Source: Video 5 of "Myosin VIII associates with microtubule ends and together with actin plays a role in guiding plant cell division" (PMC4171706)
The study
Plant cells divide by building a new wall, the cell plate, with a microtubule- and actin-containing structure called the phragmoplast, which forms at the cell centre. The authors use the moss Physcomitrella patens and tobacco BY-2 cultured cells to study class VIII myosins, a family of actin-based motors, in plant cell division.

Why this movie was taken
It is part of testing whether observations on myosin VIII in moss also apply to a seed plant. A tobacco BY-2 cell stably expressing moss Myo8A fused to three copies of GFP is filmed during division; no drug treatment is mentioned. FM4-64 is a dye that labels membrane, including membrane added to the cell plate. Three panels, left to right: Myo8A-GFP (grey), FM4-64 (grey), merge (Myo8A-GFP green, FM4-64 red). Spinning disc confocal, single focal plane, one frame per minute, printed clock 0 to 12 min. Scale bar 10 µm.

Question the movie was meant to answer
Where is Myo8A-GFP in a dividing tobacco cell, and how does its distribution compare with the FM4-64 signal over time?

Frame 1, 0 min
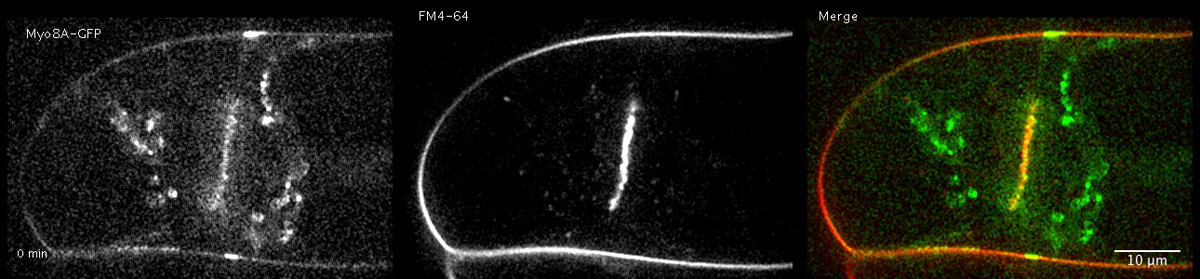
This tobacco BY-2 cell is in cytokinesis, with its new wall well under way but attached to neither side. In plant cells, phragmoplast microtubules and actin guide vesicles to the midplane, where they fuse into a cell plate. The phragmoplast then expands outward until the plate joins the parent wall at the cortical division site, a zone chosen before mitosis by the preprophase band. How the expanding edge finds that site is the open problem; a myosin on actin could link the two, and this movie asks whether moss Myo8A sits where it could do so in a seed plant.

FM4-64 marks a plate about 17 µm long, thinner and patchier at its ends, as expected where membrane is newest; roughly 7 to 10 µm of cytoplasm still separates each end from the side wall. Myo8A-GFP already lies along the plate, with a faint haze around its ends that probably reflects the phragmoplast. It is also concentrated in a cortical patch on each side wall, far brighter than the weak signal along the rest of the cortex, so it marks the likely division site before the plate arrives. The plate is not yet in that plane: it lies about 2 to 4 µm toward the cell's rounded end from a line joining the patches, most at its lower edge. A faint strand seems to run toward the upper patch, possibly in a cytoplasmic strand containing actin. Beaded GFP structures flank the plate with little FM4-64, perhaps organelles near the daughter nuclei; their identity is unknown.

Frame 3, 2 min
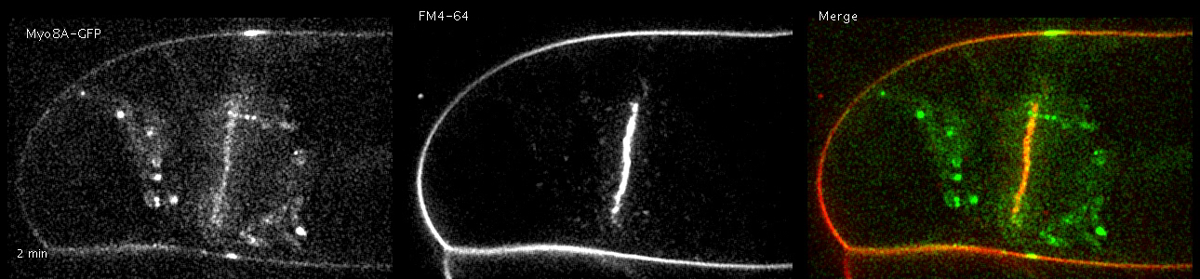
The cell plate is maturing more than lengthening. Its ends, thin and patchy at 0 min, are now a more continuous FM4-64 band, consistent with vesicles fusing into a sheet. The solid plate has gained only 1 to 2 µm, mostly at the lower end. A faint FM4-64 wisp also projects about 3 µm beyond the upper end toward the cortical patch, possibly newly delivered membrane, though one frame cannot establish that.

Myo8A-GFP stays along the plate, with diffuse signal around both growing ends, where an expanding phragmoplast would lie. Both cortical patches hold their positions while the plate is still several micrometres away, so Myo8A is stably retained at the likely division site, perhaps by cortical anchoring. The strand toward one patch is no longer clear.

The beaded GFP structures rearrange every minute, and a row now reaches the upper plate edge. They may be organelles carried along cytoplasmic strands; nothing shows them delivering Myo8A to the plate.

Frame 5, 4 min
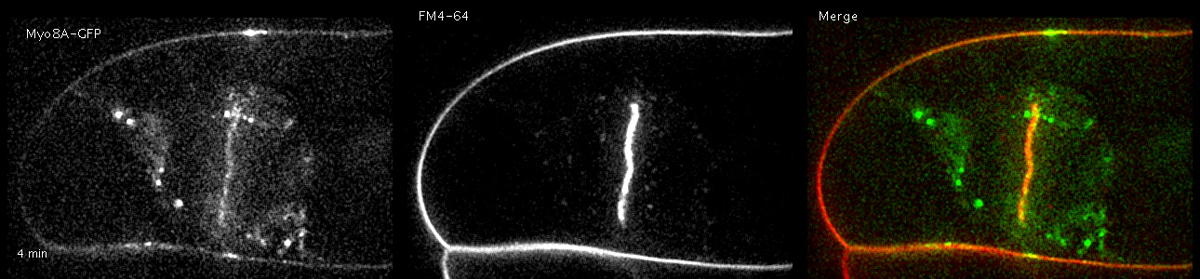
The cell plate's newest stretch is not yet a sealed sheet. At 3 min a thin gap in FM4-64 cuts across the plate about 4 µm from its lower tip, where the membrane was continuous at 2 min, and by 4 min it has largely filled again. Young plates pass through a fenestrated-sheet stage before their gaps close (PMC8825336), so this may be such an opening, or the focal plane crossing one; it is not a new piece added at the edge. Real extension is slight, about 0.5 µm at the lower edge, and the upper edge has not advanced. The wisp at that end faded without becoming plate.

The division apparatus also starts to move. Between 3 and 4 min the middle of the plate and the bead-filled cytoplasm on both its sides shift together, the plate by about 0.6 µm, toward the line joining the Myo8A patches, while the cell outline stays still. The plate therefore seems to travel with the surrounding cytoplasm, though nothing shows what moves it. It has also become slightly wavy, as expected of a still-flexible membrane sheet.

Myo8A remains along the plate and diffusely around both edges. Its weaker plate signal at 4 min comes with a dimmer GFP frame overall, so it does not show loss from the plate. Both cortical patches persist in place. Weaker Myo8A puncta also lie on the lower cortex nearer the rounded end, clearest at 3 min, so cortical Myo8A is strongest at the likely division site but not confined to it.

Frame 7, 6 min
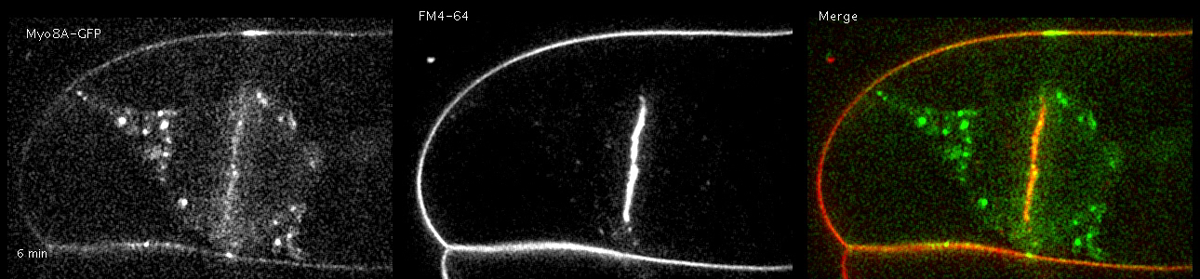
The division apparatus moves toward the plane of the cortical Myo8A patches just as the phragmoplast seems to reach the lower cortex. From 4 to 5 min the whole plate shifts sideways by about 0.8 to 1 µm, and the beaded cytoplasm on both sides shifts with it, while the cell outline and patches stay put. The plate, about 2 µm from the line joining the patches at 4 min, is then only about 1 µm from it and remains there at 6 min. In the same minute, diffuse Myo8A-GFP next to the lower cortex roughly doubles and fills the gap from the plate edge to the patch; it still does at 6 min. A phragmoplast edge engaging the cortex and drawing the plate into line would fit, but the two changes cannot be ordered at one frame per minute, and cytoplasmic flow or vacuole movement could carry the complex.

Membrane lags behind. The solid FM4-64 edge makes no lasting advance at the lower end, still about 4 to 5 µm from the patch, although faint FM4-64 specks in the gap at 6 min may be vesicles gathering there. The upper edge has resumed growth: a faint fringe at 5 min is followed by a thin, tapered extension of about 1 to 1.5 µm.

The upper cortical patch remains bright and the lower one is a smaller spot at 6 min. The row of puncta across the upper plate, present from 2 to 5 min, is absent at 6 min, though a cluster lies beside the plate's tip.

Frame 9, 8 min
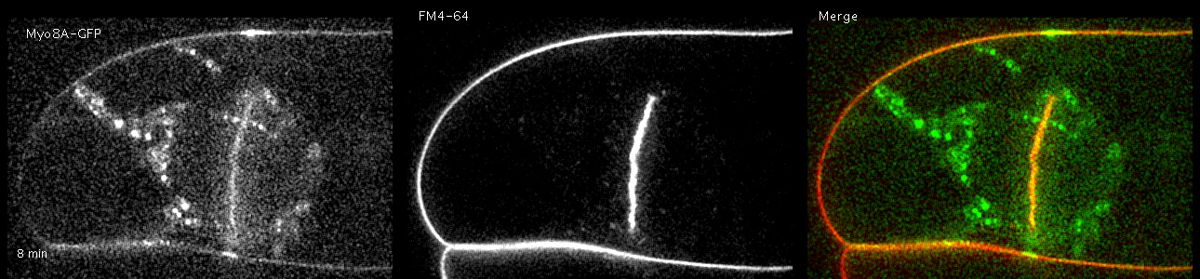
The plate's growing edges are coming into line with the Myo8A-marked cortex. By 8 min its upper end has swung about 1.3 µm sideways, to lie opposite the upper patch, and its lower end has shifted about 1 µm onto the lower patch's axis. The middle of the plate and the patches stay put, so unlike the earlier shift of the whole complex this is a bending of the plate at its edges. This fits cortical cues steering the phragmoplast, perhaps through actin and Myo8A, but uneven growth of a flexible sheet could also bend it.

The lower edge gains about 1.5 µm, mostly by 7 min, advancing into the zone where Myo8A haze and FM4-64 specks had gathered. The haze still bridges the remaining 3 to 4 µm to the lower patch and is now brightest on the patch's axis. The patch is again a short bar, so its small size at 6 min was not progressive loss. The upper edge, still about 9.5 µm from the cortex, turns more than it lengthens.

Puncta fill strands reaching the distant cortex, as expected of streaming organelles. A row of them is back across the upper plate at 7 and 8 min, where one lay from 2 to 5 min, so a lasting cytoplasmic strand probably crosses or abuts the plate there; nothing shows these puncta delivering Myo8A.

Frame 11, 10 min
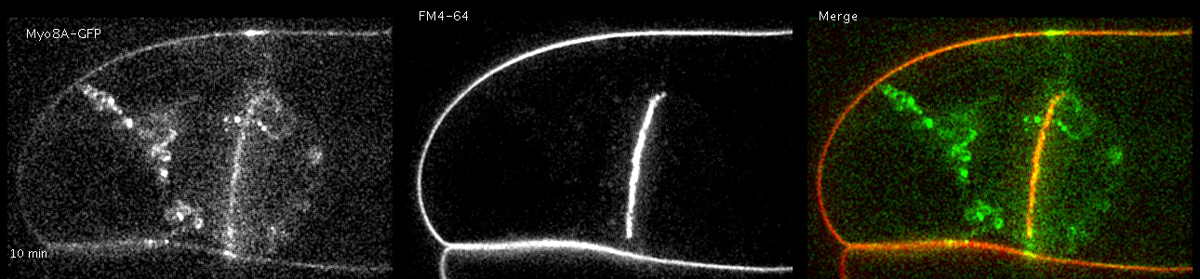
The lower plate edge is closing on the cortex along the axis of the Myo8A patch. FM4-64 shows little growth by 9 min, then the solid edge advances about 1 µm by 10 min, ending a little over 2 µm from the wall. Myo8A-GFP in the intervening gap is concentrated on the patch's axis, so plate, gap and patch form an almost continuous line. This fits a phragmoplast already contacting the division site while membrane fills in behind, but the plate has not attached.

The upper end keeps turning: by 10 min it has passed the line joining the patches by about 1.5 µm, though it still faces the broad upper patch, and it gains a small hooked tip. An edge that overshoots is not being held tightly on course at that distance from the cortex. The middle of the plate moves closer to the line, and the kink still present at 9 min has smoothed into a gentle curve, as expected of a remodelling sheet. Faint Myo8A-GFP, and perhaps an FM4-64 trace, extends from the tip toward the upper patch, possibly along an actin-containing cytoplasmic strand like the one suspected at 0 min.

Beads reshuffle within a persistent cytoplasmic strand, while another strand's beads vanish. The row across the upper plate stays in place.

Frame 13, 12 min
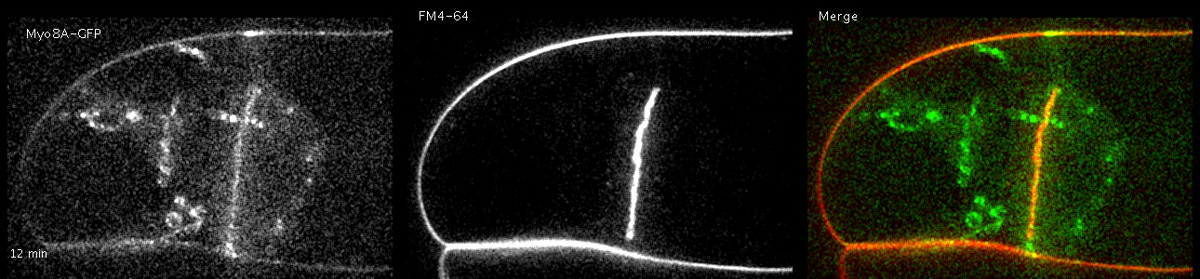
The cell plate pauses just short of its lower attachment site: its solid FM4-64 edge barely advances and still lies about 2 µm from the wall. Myo8A-GFP nevertheless fills that gap as a narrow bright bar through to the cortical patch, consistent with phragmoplast material occupying it before membrane does. The upper edge gains about 0.5 to 1 µm as its hooked tip straightens and swings partly back toward the line joining the patches, so its overshoot was not lasting. A faint band of Myo8A-GFP now runs from that tip across the 8 µm gap toward the upper patch, clearest at 12 min. It may be a cytoplasmic or actin strand on that side too, though it is far weaker than the lower bridge. A slight kink in the upper part of the plate suggests the sheet is still flexible.

Both cortical patches stay put while bead-bearing strands reorganise: an oblique strand gives way to a more horizontal one, and a new bead cluster comes to lie against the upper cortex. The beads across the upper plate persist, so they may occupy a stable strand there.

The movie ends before attachment. Myo8A marks the plate and the likely division site throughout, with FM4-64 strong on the plate and along the whole cell outline but not picking out the patches as Myo8A does; whether Myo8A guides expansion remains untested here.

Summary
In this dividing BY-2 cell, the cell plate expands and moves into a plane that Myo8A already marks on the cortex. At 0 min the FM4-64-labelled plate is about 17 µm long and lies 2 to 4 µm to one side of the line joining two cortical Myo8A patches. Between 3 and 5 min the plate and the cytoplasm on both its sides shift together by more than 1 µm toward that line, while the cell outline and patches hold still. By 8 min both plate ends have bent further into line, the upper one overshooting by about 1.5 µm at 10 min before swinging partly back. Growth is stepwise and unequal: the lower edge gains about 4.5 µm, the upper only about 2 µm. A gap that opens within the young plate at 3 min refills by 4 min.

Myo8A stays along the plate and at both patches. It spans the lower gap from 5 min, when its signal there doubles as the plate shifts, and narrows to a bright bar by 10 to 12 min. At the end the plate is about 24 µm long and unattached, with roughly 2 µm left below and 8 µm above. An actin-based link between plate edge and cortex would fit this, but neither actin nor force was observed.

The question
Myo8A-GFP occupies the cell plate, the diffuse zone around its edges, and two cortical patches, with weaker signal along the rest of the cortex. It overlaps FM4-64 along the plate in every frame. This is not simply dye bleed-through, since the rounded end wall is strongly FM4-64-labelled but almost GFP-free. The patches precede the plate and stay put (0–12 min), and at 0 min FM4-64 is hardly stronger there than on nearby wall. At the lower edge Myo8A extends beyond solid membrane to the cortex from 5 min on.

The movie answers the localisation question clearly for this cell and plane. It answers the time comparison partly, because recording starts after plate formation and ends before attachment, and FM4-64 on the plate is too near display saturation for its amount to be compared. It cannot show whether Myo8A guides expansion, or whether the patches belong to a ring; in the paper's moss movies the same fusion does form a cortical band around the division site.

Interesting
1. The plate and flanking cytoplasm move together toward the patch plane just as Myo8A fills the lower gap (4–5 min). A phragmoplast edge engaging the cortex could pull the complex into line, or flow and vacuole movement could carry it there and so bring the edge within reach. The coincidence is clear in this one cell, its cause a guess. In BY-2 cells actin gathers near the plate edges, and disrupting it slows late expansion by about a quarter (PMC2490694). Image actin and microtubules with Myo8A every few seconds, then sever the bridge by laser and see whether the plate recoils.

2. The upper edge turns toward its patch while still about 9.5 µm away, then overshoots. This may reflect loose long-range steering along cytoplasmic strands, or chance bending of a flexible sheet. The turn is clear, its cause uncertain. Compare edge paths in 3D across many cells, with and without myosin VIII activity.

3. Beaded, sometimes ring-like GFP structures move along strands, and a row lies across the upper plate at 2–5 and 7–12 min. They may be organelles carrying Myo8A, overexpression aggregates or autofluorescence. Their mobility is clear, their identity unknown. Test untransformed cells, organelle markers and lower expression.

